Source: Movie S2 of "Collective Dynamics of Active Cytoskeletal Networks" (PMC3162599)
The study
The authors mix purified proteins, with no cells, to make a minimal cytoskeleton: actin filaments, the crosslinker fascin and filaments of the motor myosin-II. They vary ATP and salt, film the networks by fluorescence microscopy, track individual structures and compare with simulations.

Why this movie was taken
It is the no-ATP condition, so the motors have no fuel; the opening title card calls it a passive network. The card gives 1 µM Alexa 555-actin, 1 µM fascin, 0.1 µM myosin and 0 mM ATP. Actin and myosin are from rabbit skeletal muscle; fascin is recombinant human. Only actin is fluorescent, so brighter means more actin; fascin and myosin are not seen. Single panel, greyscale after the tinted title card (the tint is not explained), in a sealed chamber. The printed clock is in minutes and reads 119.9 min in the last frame; the paper counts time from the start of polymerization. Interval between movie frames is not stated. Scale bar 100 µm.

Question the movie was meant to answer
Without ATP, what structures do these proteins form, and how, if at all, do they move and change over time?

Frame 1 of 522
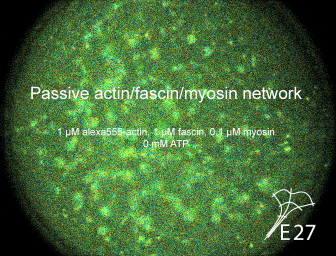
This is a cell-free, minimal cytoskeleton: actin polymerizes into filaments, fascin bundles them, and myosin-II assembles into multi-headed motor filaments that can bridge several actin filaments or bundles. Normally, each myosin head binds actin, makes its power stroke, and releases when fresh ATP binds, so a motor filament can walk along actin and pull structures together. In other work, heads without ATP stay locked on actin in rigor, so here myosin should act as a strong, long-lived crosslinker alongside fascin. With equal actin and fascin and one myosin per ten actins, binding sites for both are plentiful. The experiment asks how far assembly gets when only polymerization, diffusion, collision and sticking can shape it, and whether anything moves in a directed way.

Actin is already unevenly distributed behind the title: small, compact accumulations, some joined into short irregular chains, stand out from a dim haze. The clumps are probably filaments gathered by fascin and rigor myosin, and the haze probably unbundled filaments, monomer and out-of-focus material; single filaments cannot be resolved at this noise level. No connected network spanning the chamber is evident. This card shows no clock, so the stage of polymerization is uncertain, and one frame cannot reveal motion.

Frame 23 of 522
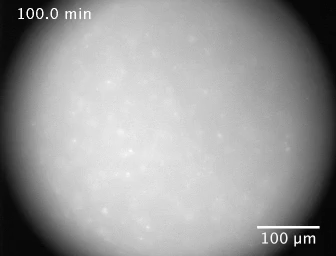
By 100 minutes after polymerization began, the proteins have formed scattered, separate clusters rather than a visibly connected network. This clock reading settles the earlier uncertainty about stage: filament growth has probably levelled off, so any later change should come mainly from existing structures meeting, sticking or rearranging. The sharpest clusters are about 4–5 µm across as imaged, close to what this movie can resolve, while softer ones reach 10 µm or more; nearest neighbours are typically 15 µm or so apart. They are probably small bundles held by fascin and rigor myosin. Sharp and soft clusters side by side probably lie at different depths, while the strong haze suggests that much actin remains outside them, as loose filaments, monomer or clusters out of focus.

Several foci, including the short chain near the right edge, sit where they did behind the title. That fits slow or tethered clusters, but the card may come from nearly the same moment, so it does not prove immobility. The foci look fainter against the haze because the display contrast differs, which is no evidence of disassembly. Nothing yet shows directed transport or contraction.

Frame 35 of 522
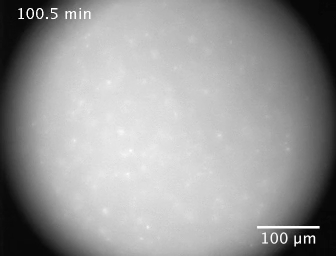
The actin clusters hold their places over this half-minute, which shows that they are nearly immobile, something the title-card comparison could not establish. The brightest foci stay within about a micrometre of where they were, neighbours do not converge, and the short chain near the edge of the illuminated area keeps its spacing. No contraction or transport shows, as expected if myosin without ATP is locked in rigor and can link filaments but not pull them.

The stillness also says something about the surroundings. A free particle 3 µm across in water would typically wander several micrometres in 30 s, so these foci are probably restrained by the dim filaments around them, by attachment to the chamber surface, or by unseen extensions that make them larger than they look.

Some faint foci sharpen or fade. Small clusters drifting through the focal plane or noise could cause this, so it is not evidence of new assembly.

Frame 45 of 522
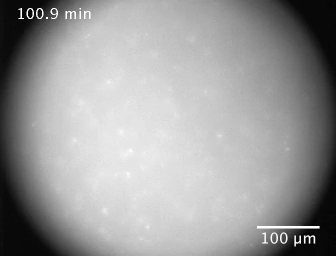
The actin clusters remain arrested: over these 24 seconds the bright foci again stay within about a micrometre or two of their places, and none visibly merge, split or draw together. That continues to fit a system in which rigor myosin and fascin hold filaments together but no power-stroke cycle pulls on them, although so short a window could not exclude very slow rearrangement.

One focus left of centre helps with the question of hidden extensions. It has a dim arm roughly 10–15 µm long, which points the same way at the start and end, so this cluster is probably a dense knot on a larger, looser actin bundle. Greater size would slow its diffusion, but a free object that long should still wander a couple of micrometres in this time, so the mesh or the chamber surface probably restrains it too. The arm's brightness and the haze fluctuate together and fall back, which does not indicate growth.

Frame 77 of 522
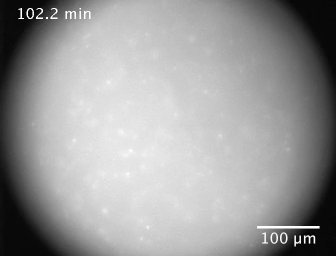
The actin clusters stay arrested for another 78 seconds, and their small excursions are not adding up. The bright foci end within about 1–2 µm of where they began, no farther than they moved in the earlier, shorter windows. A free 3 µm particle in water would typically wander about 7 µm in this time, so the clusters look caged or tethered rather than just slow.

The knotted bundle left of centre strengthens this reading: its arm keeps its direction, whereas a free rod of that length would probably have turned by tens of degrees. The tether itself is unseen and could be the surrounding mesh or the chamber surface.

Neighbouring foci neither converge nor fuse, consistent with rigor myosin holding actin without pulling. Faint foci look crisper across the whole field at once, which suggests image quality rather than new bundling.

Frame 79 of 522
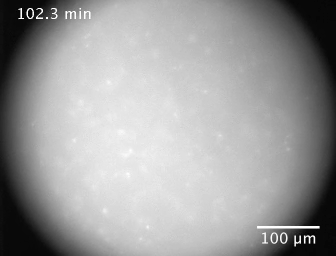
The actin clusters stay caged over these roughly five seconds: the bright foci remain within about a micrometre of their places, and the knotted bundle keeps its arm pointing the same way. So short an interval adds little to the case against slow rearrangement, but there is still no sign of rigor myosin pulling neighbours together.

The cluster just below the knotted bundle seems to gain a weaker lobe on the side away from the bundle in the two later frames, while its core hardly shifts. That brightening is no larger than the chance flicker of the haze, so it does not show a small bundle tilting, a neighbour arriving, growth or fusion. The cluster is best read as unchanged.

Many faint foci that had looked crisper now soften again, which supports reading that earlier gain as image quality rather than new bundling.

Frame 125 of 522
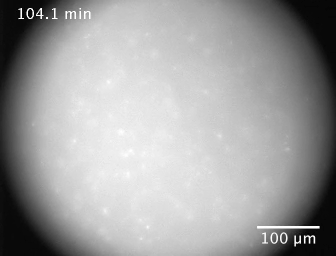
The actin clusters remain caged for nearly two more minutes. Most bright foci finish within about a micrometre of their starting places, whereas a free 3 µm particle in water would typically wander about 8 µm. Their displacement is not growing with the longer wait, which favours elastic restraint by tethers or mesh over slow free diffusion. Neighbours neither converge nor fuse, as expected if rigor myosin can hold actin but not cycle.

The knotted bundle keeps its orientation, with its knot and the bead in its arm still about 9 µm apart. The knot stands out less only because the whole image brightens by nearly 2% and the actin here is already at the top of the display range; this is not loss of actin. The extra lobe on the cluster below it is no longer distinct, as expected of noise.

A small focus near the left edge of the illuminated area seems to dim and return at the same place, but averaged over tens of seconds its brightness holds steady. Neither it nor the other flickering faint foci shows assembly or disassembly.

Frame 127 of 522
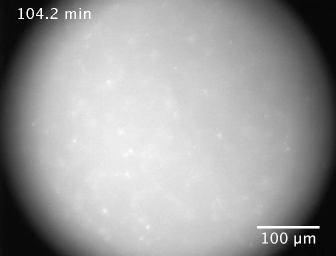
The actin clusters remain caged over these roughly five seconds. The bright foci stay within about a micrometre of their places and none approach each other or fuse, so rigor myosin still shows no sign of pulling. An interval this short cannot test for slow rearrangement.

The knotted bundle left of centre keeps its direction and its length of a little over 10 µm. Its arm joins the dense knot as a nearly continuous streak partway through, then looks like separate beads again. Knot and arm lie so close to the movie's resolution, and so near the top of the display range, that noise alone can fill or open the gap between them; this is no evidence that the bundle flexes or breaks up.

Many faint foci across the field also lose contrast together while the compact ones persist in place, which points to image quality rather than bundles dissolving.

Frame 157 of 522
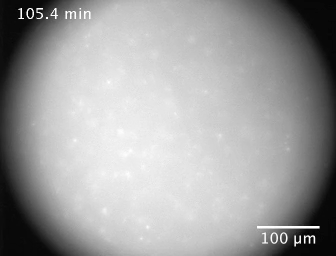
The actin clusters stay caged for another 72 seconds: the bright foci finish within about a micrometre of their starting places, against roughly 6–7 µm for a free 3 µm particle in water, and none converge or fuse. Rigor myosin still appears to hold actin without pulling it.

The cluster below the knotted bundle may belong to a larger structure. Two fainter foci lie almost in line with it, at successive spacings of about 18 and 22 µm that do not change. A dim actin bundle could connect them, but none is resolved, and separately anchored clusters would look the same.

Near this row and the knotted bundle, a faint focus seems to become distinct partway through. It was already there earlier, at much the same brightness, so it is neither new assembly nor an arrival. The bundle's knot looks dimmer as the image brightens slightly, an effect of the crowded top of the display range rather than a tilt or a loss of actin.

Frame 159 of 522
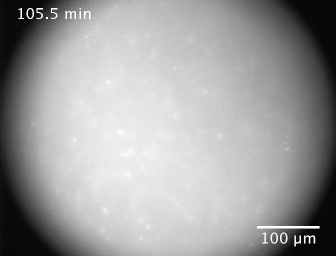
The actin clusters stay caged over these roughly five seconds. The bright foci keep within about a micrometre of their places and none approach or fuse, so rigor myosin still shows no sign of pulling, though the interval is too short to test for slow rearrangement.

The two fainter foci in line with the cluster below the knotted bundle lose contrast without shifting, as does the faint focus near that row. Filaments held by fascin and rigor myosin would be unlikely to come apart at so many sites at once, and the whole image dims by about 1% too, so image quality is the likelier cause than disassembly. No bundle linking the row has emerged, so whether it is one structure remains open. The knotted bundle keeps its direction, and its arm shows as a separate bead beside the knot.

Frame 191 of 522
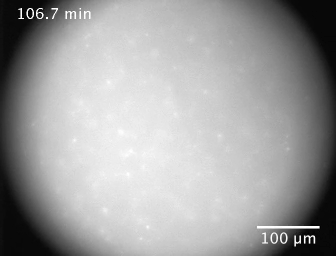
The actin clusters stay caged for another 72 seconds. The bright foci finish within about a micrometre of their starting places, compared with the 6–7 µm expected of a free 3 µm particle in water, and none approach or fuse, so rigor myosin still shows no sign of pulling.

The knotted bundle hints at a faint spur on the side of the knot away from its arm. A dim tail and a separate faint focus have lain on that side since the start of the clocked record, and neither has brightened beyond noise, so nothing has stuck to the knot or visibly flexed into view.

The row below seems to gain a thin, dim streak joining the cluster to its nearer neighbour at the end. Averaged over this interval and earlier ones, that gap is always somewhat brighter than the haze on either side and has not changed. A steady thin bundle could lie there, but spill-over of light from the two foci would also fill the gap, so the link remains unproven.

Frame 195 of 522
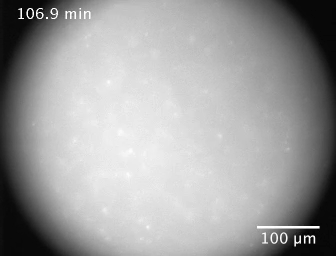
The actin clusters stay caged over these roughly ten seconds: the bright foci keep within about a micrometre of their places and none approach or fuse. A free 3 µm particle in water would wander only about 2–3 µm in this time, so this adds little to the case for tethering, but rigor myosin still shows no sign of pulling.

The cluster below the knotted bundle seems to lengthen briefly away from the bundle and then shorten, while the faint tail beside the knot and the streak along the row weaken. The image's brightness steps down and contrast drops across the field at the same moment, so these changes are best put down to image quality. They show neither flexing nor disassembly, and they leave the row's link unconfirmed.

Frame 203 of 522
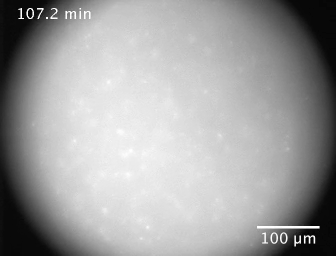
The actin clusters stay caged over these roughly 20 seconds: the bright foci keep within about a micrometre of their places, where a free 3 µm particle in water would typically wander 3–4 µm. None approach or fuse, so rigor myosin still shows no sign of pulling.

The knotted bundle's arm comes to look nearly as bright as its knot, without lengthening or turning. The brightest actin here is pressed against the top of the display range, which hides differences between knot and arm, so this does not show actin moving into the arm. The two fainter foci in the row return at their old spacings and the faint focus near them reappears in place, as contrast recovers across the whole field. Material that fades and returns everywhere at once in the same positions was there all along, which further weakens disassembly as an explanation. No bundle linking the row is clearly resolved.

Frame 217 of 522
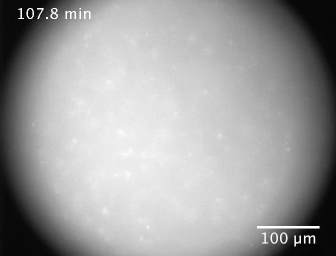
The actin clusters stay caged over these roughly 36 seconds: the bright foci keep within about a micrometre of their places, where a free 3 µm particle in water would typically wander 4–5 µm. None approach or fuse, so rigor myosin still shows no sign of pulling.

The knotted bundle's arm and knot flicker as the whole image steps up and down in brightness by about 1–2% several times, which moves them in and out of the top of the display range; their spacing and direction hold. The dim streak between the cluster below and its nearer neighbour looks clearer in the final frame, but the gap is no brighter than it has been on average, so this is no new evidence for a link.

Beyond the knot, on the side away from the arm, faint material about 20 µm off seems to become visible over the last 12 seconds or so. It was already there minutes earlier at nearly the same brightness, so it is a lasting neighbour of the bundle. Whether it belongs to the same bundle is unclear.

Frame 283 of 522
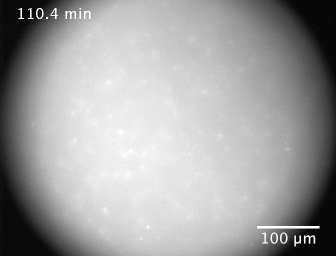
The actin clusters stay caged for another 2.6 minutes, one of the longest intervals so far. The bright foci finish within about a micrometre of their starting places, whereas a free 3 µm particle in water would typically wander 9–10 µm. Displacement still does not grow with waiting time, which favours tethers or mesh over slow free diffusion. Neighbours neither approach nor fuse, so rigor myosin still shows no sign of pulling.

Near the centre of the field, a compact focus now appears as the end of a thin, slightly curved streak about 20 µm long. Averaging many earlier frames shows the same dim line in the same place from the start of the clocked record, so it has not been captured or assembled here. It is probably a fine actin bundle with a dense end, too faint to show reliably in single frames, which supports the idea that some foci are parts of longer structures.

The row below the knotted bundle keeps its old spacings and its link stays unconfirmed. The faint material beyond the knot persists too, apparently held in place.

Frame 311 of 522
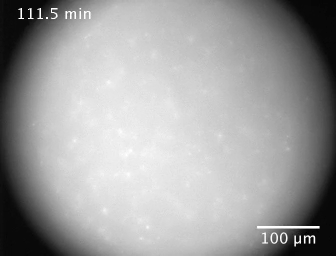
The actin clusters stay caged for another 66 seconds or so. The bright foci finish within about a micrometre of their starting places, where a free 3 µm particle in water would typically wander about 6 µm. None approach or fuse, so rigor myosin still shows no sign of pulling.

The fine streak near the centre seems to fade back to a soft focus at one end. Averaged over the interval, however, the line is as bright as before, so the fading belongs to noisy single frames and not to a bundle leaving the focal plane or coming apart. It remains a lasting part of this structure.

The pair of foci near the upper left edge of the illuminated area ends looking like a short streak, but the gap between them has brightened no more than noise allows. The row keeps its spacing, its link still unresolved.

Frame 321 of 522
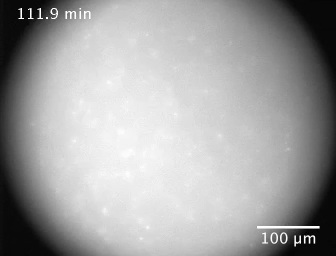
The actin clusters stay caged over these roughly 24 seconds: the bright foci keep within about a micrometre of their places, where a free 3 µm particle in water would typically wander about 4 µm. None approach or fuse, so rigor myosin still shows no sign of pulling.

The knotted bundle first looks sharper, then blurs into one patch in the final frame. Both changes come with abrupt steps in the brightness of the whole image, down by about 4% at the start and up by about 5% at the end. The last step pushes knot and arm together against the top of the display range, so the actin has not fused or changed shape.

The row below the knotted bundle seems joined by a dim band for 10 seconds or more. The gap is only slightly brighter than its long-term level, within noise, so a thin bundle is possible but no better supported. The focus near the centre and the upper-left pair also stay in place.

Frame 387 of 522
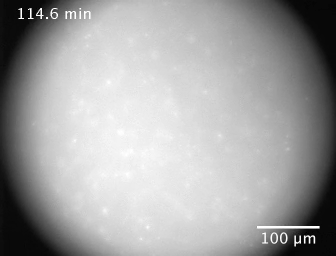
The actin clusters stay caged for another 2.7 minutes, one of the longest intervals so far. The bright foci finish within about a micrometre of their starting places, where a free 3 µm particle in water would typically wander 9–10 µm. None approach or fuse, so rigor myosin still shows no sign of pulling. The knot and arm become faintly separable again within about half a minute, in their old orientation, although the image stays bright enough to keep their contrast low; their blurring into one patch was not fusion.

Below and to the right of the row, a faint, broad band roughly 40–50 µm long curves to a soft focus. It seems to come and go in single frames, but averages show it at the same place and brightness from the start of the clocked record. It is probably a long actin bundle, or a line of smaller ones, lying partly outside the focal plane, and it has not grown. That strengthens the case for dim extensions that could anchor clusters. The row keeps its spacings of about 18 and 22 µm, with its link still unresolved.

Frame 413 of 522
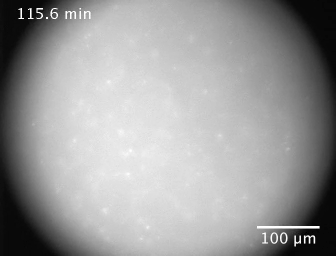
The actin clusters stay caged for about another minute: the bright foci finish within about a micrometre of their starting places, where a free 3 µm particle in water would typically wander about 6 µm. None approach or fuse, so rigor myosin still shows no sign of pulling.

The knotted bundle's knot sharpens steadily, and so does the cluster below it. The whole image dims by about 5% over this interval, so these brightest accumulations drop away from the top of the display range and regain their contrast. The change reports neither gathering of actin into the knot nor neighbours lying at different depths.

The row below the knotted bundle looks like a thin streak over the last 10–20 seconds. The gap next to the brightest cluster is slightly brighter than usual and the farther gap is dimmer, both within noise, so no continuous 30 µm bundle is established. The foci themselves have kept their spacing for minutes, which argues against new assembly.

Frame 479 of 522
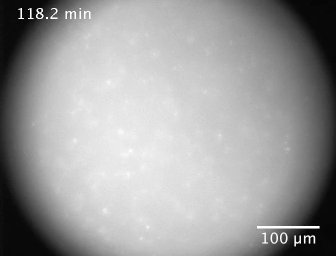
The actin clusters stay caged for another 2.6 minutes: the bright foci finish within about a micrometre of their starting places, where a free 3 µm particle in water would typically wander 9–10 µm. None approach or fuse, so rigor myosin still shows no sign of pulling.

The row below the knotted bundle alternates between separate foci and a dim band joining the brightest cluster to its nearer neighbour, while the farther focus, about 40 µm from that cluster, remains in line. On average the nearer gap is brighter than the haze beside it and holds steady, so any bundle there is probably permanent, and its comings and goings are noise. A continuous link across the whole row is still not resolved.

Near the centre of the field, one compact focus seems to soften while another below it sharpens, both in place. Neither changes beyond noise, and the sharp foci elsewhere keep their contrast, so there is no sign of assembly, disassembly or a focus shift.

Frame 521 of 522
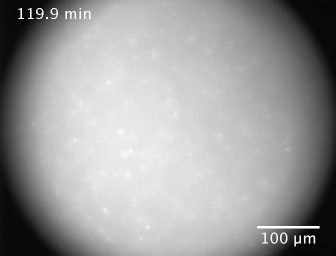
The actin clusters stay caged to the end of the record, another 1.7 minutes: the bright foci finish within about a micrometre of their starting places, where a free 3 µm particle in water would typically wander about 8 µm. None approach or fuse. The knotted bundle keeps its direction and the row its spacings, its link unresolved. A focus beside a bright cluster near the lower edge of the illuminated area looks crisper, but within noise.

Over some 20 minutes, clusters more than 230 µm apart keep their separation to within about half a micrometre, and there is no contraction, directed transport, coarsening or measurable growth. The flicker of single foci is barely above that of empty haze. In the study's companion movies with ATP, by contrast, the same proteins form bundles tens of micrometres long that visibly travel and turn. In other work, fascin without myosin also makes long, uniform bundles, with ATP present (PMC3388086). Compact, frozen clusters therefore fit actin locked early by rigor myosin, which would stop bundles lengthening, sorting or merging. Short filaments made with little free ATP could do the same, and the tethers remain inferred.

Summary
Actin polymerizes, fascin bundles it, and myosin filaments can bridge it. In other work, ATP binding is what releases a myosin head from actin (PMC5227740), so without ATP the motors should stay locked in rigor, leaving assembly to polymerization, diffusion and sticking. Main assembly had apparently finished before the clocked record began, at about 100 min after polymerization started. The proteins then formed scattered actin clusters, the sharpest 4–5 µm across as imaged and typically 15 µm or so from a neighbour, in a strong haze, probably of loose filaments, monomer and out-of-focus bundles.

From 100 to 120 min the system stayed frozen. Averaged positions of the bright clusters changed by only about 0.3 µm, where a free 3 µm particle in water would typically wander about 25 µm. None visibly merged, split or converged. Some clusters seem to be dense parts of longer structures: a knot with an arm, a fine streak near the centre and a curved band 40–50 µm long. These were present throughout and did not grow. Their apparent comings and goings are mostly noise, and the knot's fading and return followed the brightness of the whole image, because it lies at the top of the display range. The system looks passively assembled, then arrested, with tethers inferred rather than seen.

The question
Without ATP, actin forms small, separate clusters and probably some thin bundles. They hold their places and show no contraction, directed transport or coarsening over 20 minutes: clusters more than 230 µm apart keep their separation to about half a micrometre. Frames 23 and 521 show this best, because the same foci keep their spacing. Frames 311–321 and 387–413 show the brightness changes that mimic blurring and sharpening. The companion movies with ATP show long bundles instead; at high ATP the structures typically shift by about 4 µm in 10 s, so the same approach would have revealed such motion here.

The movie answers the question partly. Late immobility is clear. How the structures formed was not recorded, and a dim, connected mesh could be hidden in the haze. Together, the movies tie the arrest to missing ATP, but myosin and fascin are unseen, so they cannot separate rigor crosslinking from effects of ATP on polymerization.

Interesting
1. Clusters move no farther over 18 minutes than over 10 seconds, and what little motion appears is close to measurement noise (frames 23–521). This could mean a stiff, dim mesh or attachment to the chamber surface. The mix of sharp and soft clusters suggests that they lie at several depths, which favours a mesh. I am confident of the confinement but unsure of its cause. Confocal stacks, passivated chambers and tracer beads would separate these.

2. Clusters are compact, whereas fascin alone, with ATP, gives long, uniform bundles in other work (PMC3388086). Rigor myosin may glue filaments together before fascin can align them. Alternatively, filaments may be short: fascin gathers short filaments into separate bundles and long ones into networks (PMC9479110). Confidence is moderate for a role of rigor myosin. Omitting myosin or fascin at 0 ATP, labelling both, and measuring filament length would test it.

3. Clusters persist without evident growth or loss. In other work, bare ADP-actin filaments lose about six subunits per second from their barbed ends when free actin is washed away (PMC3181223), so crosslinking may protect filaments here. This is speculative, since nucleotide carried over with actin and free monomer could contribute. Pelleting over time, with and without each crosslinker, plus nucleotide measurements and actin photobleaching, would test it.

